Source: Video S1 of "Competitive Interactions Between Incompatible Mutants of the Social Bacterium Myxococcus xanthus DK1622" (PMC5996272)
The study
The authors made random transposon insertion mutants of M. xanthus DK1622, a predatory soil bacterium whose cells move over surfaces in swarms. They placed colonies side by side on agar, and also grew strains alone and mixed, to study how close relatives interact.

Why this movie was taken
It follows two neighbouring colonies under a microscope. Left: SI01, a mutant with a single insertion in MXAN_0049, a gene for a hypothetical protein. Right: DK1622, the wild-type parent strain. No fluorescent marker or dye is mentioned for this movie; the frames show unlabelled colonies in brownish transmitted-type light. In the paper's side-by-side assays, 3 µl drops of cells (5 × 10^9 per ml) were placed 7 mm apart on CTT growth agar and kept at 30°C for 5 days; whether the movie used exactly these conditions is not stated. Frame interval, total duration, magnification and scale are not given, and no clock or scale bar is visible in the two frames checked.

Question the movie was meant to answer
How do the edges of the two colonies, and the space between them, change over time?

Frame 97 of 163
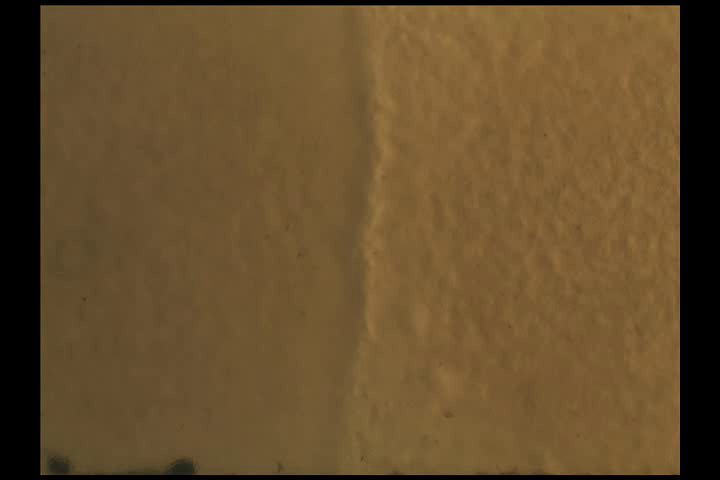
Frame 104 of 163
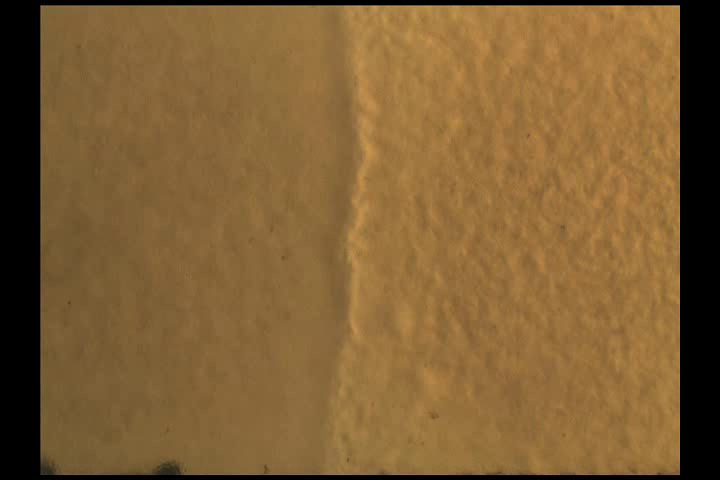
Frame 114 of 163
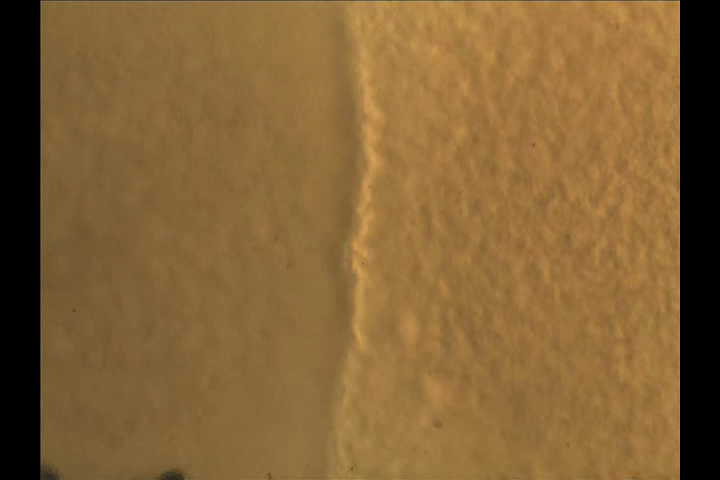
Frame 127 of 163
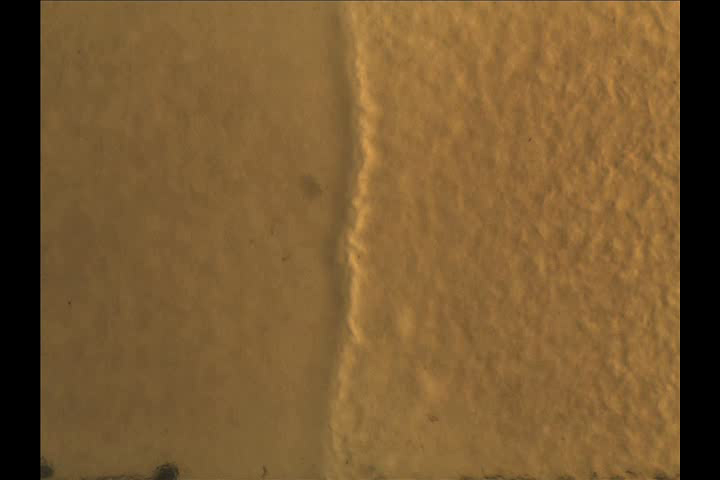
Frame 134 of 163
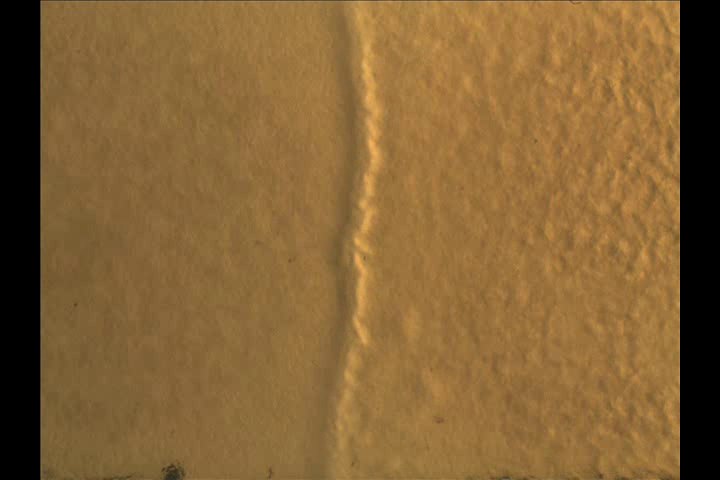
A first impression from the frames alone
A paler strip flanks the seam on the SI01 side and its inner edge curves like the original SI01 front. Seen: from about frame 97, and clearest at 149-163, the SI01 layer next to the seam is paler than its interior. The darker interior ends along a convex line resembling SI01's starting outline in frame 1. Inference: either this strip is younger, thinner SI01 growth over formerly bare agar, so the layer keeps a footprint of the starting gap, or SI01 cells are sparser there because of contact damage. The notes reported no widening clear zone and did not consider this fixed, partial pale strip. The uneven lamp also brightens the field toward DK1622, but a straight lighting gradient would not readily give a curved inner edge.

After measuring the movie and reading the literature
Old droplet outline stays visible inside the colony
In the last part of one movie, a slightly paler strip lies beside the seam between two bacterial colonies, and its curved inner edge sits close to where the mutant colony began, most likely because the original droplet stays optically denser than the growth that later spread past it.

What is missing comes first. Thickness was not measured, there is no SI01-SI01 movie, and this is one seam in one movie. In the still SI01-SI01 panel the middle is only diffusely paler, with no crisp arc.

Two colonies of Myxococcus xanthus, the mutant SI01 and its parent DK1622, meet and raise a seam. The first reader saw a paler strip on the SI01 side whose inner edge resembles the colony's starting outline.

The movie consists of about 22 held stills, nine of them in the stated window. I fitted a circle to SI01's early margin, moved it with an agar speck, and asked how well it explains brightness left after smooth lighting is removed. It beats 95% of random arcs in 5 of 9 late stills and at least 99.7% in the last three. In the four stills from 97 to 125 it does not, so the stated start at frame 97 is not shown. In the last three stills the area outside the arc is 3-4% paler. The best position follows the speck with a constant 9-10 px offset, and straighter arcs fit poorly, so neither lamp nor camera explains it. The strip does not widen over these three stills.

Some results go against a simple footprint. In seven early stills the same model finds only a 1-2% step at the visible colony margin, so the drop was then hardly darker than bare agar. The contrast therefore grew later, when the seam was present. At 132 and 139 the position matches less tightly.

A footprint of the inoculum is still the best explanation, about 0.8. Paler middles between convex discs are clear in about 4 of 12 boundary-free self pairs of Figure 1B, though absent in DK1622-DK1622. SI01 alone has a darker centre and paler rim. A published caption describes darker centres and less opaque, cell-covered surroundings in freely merging DK101 colonies (PMC6880969). Such a pattern thus needs no incompatibility. Damaged cells do occur at this boundary (PMC6627406), and a narrow damaged band was stained for SI04, but a damage zone should follow the seam and not the old drop. Damage, or cells moving into the ridge, could still contribute; neither was tested.

Seen: a curved, agar-fixed pale edge near the early outline, late in this movie. Untested: that the strip is thinner or younger, and why its contrast grew. All that is new is a measured match in one movie, so the interest is low.

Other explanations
1) Contact damage thins SI01 near the seam (about 0.07). For: MXAN_0049 is the immunity gene for nuclease MXAN_0050 and damaged cells occur in that boundary; contrast rises only after the seam forms; SI01-SI01 lacks a crisp arc. Against: in Figure S1 (SI04, not SI01) the red band is narrow at the seam; a damage zone should follow the seam, while this edge follows the old arc and does not widen at 147-162. No damage stain exists for this pair in the source paper's figures that I opened. 2) Cells drawn from the strip into the ridge (about 0.07; may add to the footprint). For: cells pile up at the edges; DK1622 texture near the seam is also lower (162: 20 near, 32-40 far, x1000). Against: does not predict the old arc; DK1622's own old outline was not tested. 3) Optical effect of the ridge (about 0.03). Against: survives seam-parallel terms and a 45 px mask. 4) Lamp gradient (about 0.03). Against: survives polynomial correction; moves with the speck.

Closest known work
Nearest: PMC6880969 (opened in part): caption says two freely merging DK101 colonies have darker centre regions surrounded by less opaque regions that are covered by cells, and no colony-merger incompatibility. Same: darker centre and paler outer growth at a colony interface, without kin discrimination. Differs: another strain, a still image, caption read but image not seen, no comparison with a starting outline. PMC6627406 (opened in part): same gene pair, damaged cells in the boundary; no pale strip found in the passages read. PMC4928896 (opened in part): models expansion from the edge of an initial spot; no footprint in the passages read. Left as new: only the measurement that, in this one SI01-DK1622 movie, the late inner edge lies within about 10 px of the early outline.

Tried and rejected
A parabola outline was badly placed (apex y=97) and replaced by a circle. Free circle fits at 109-139 were unstable and are not used. At 57-87 the fitted edge lies about 30 px outside the early circle, read as SI01's then-current margin. Row-averaged profiles show no obvious step. An automatic search for more specks to test rotation found mainly seam features; matching these by hand gives shifts within about 3-5 px of the speck's, top and bottom, so large rotation is unlikely but not formally measured. The earlier wording 'many self pairs' was replaced by a count after closer views. Arc-null fractions are per still and not independent, because all stills show the same colony.

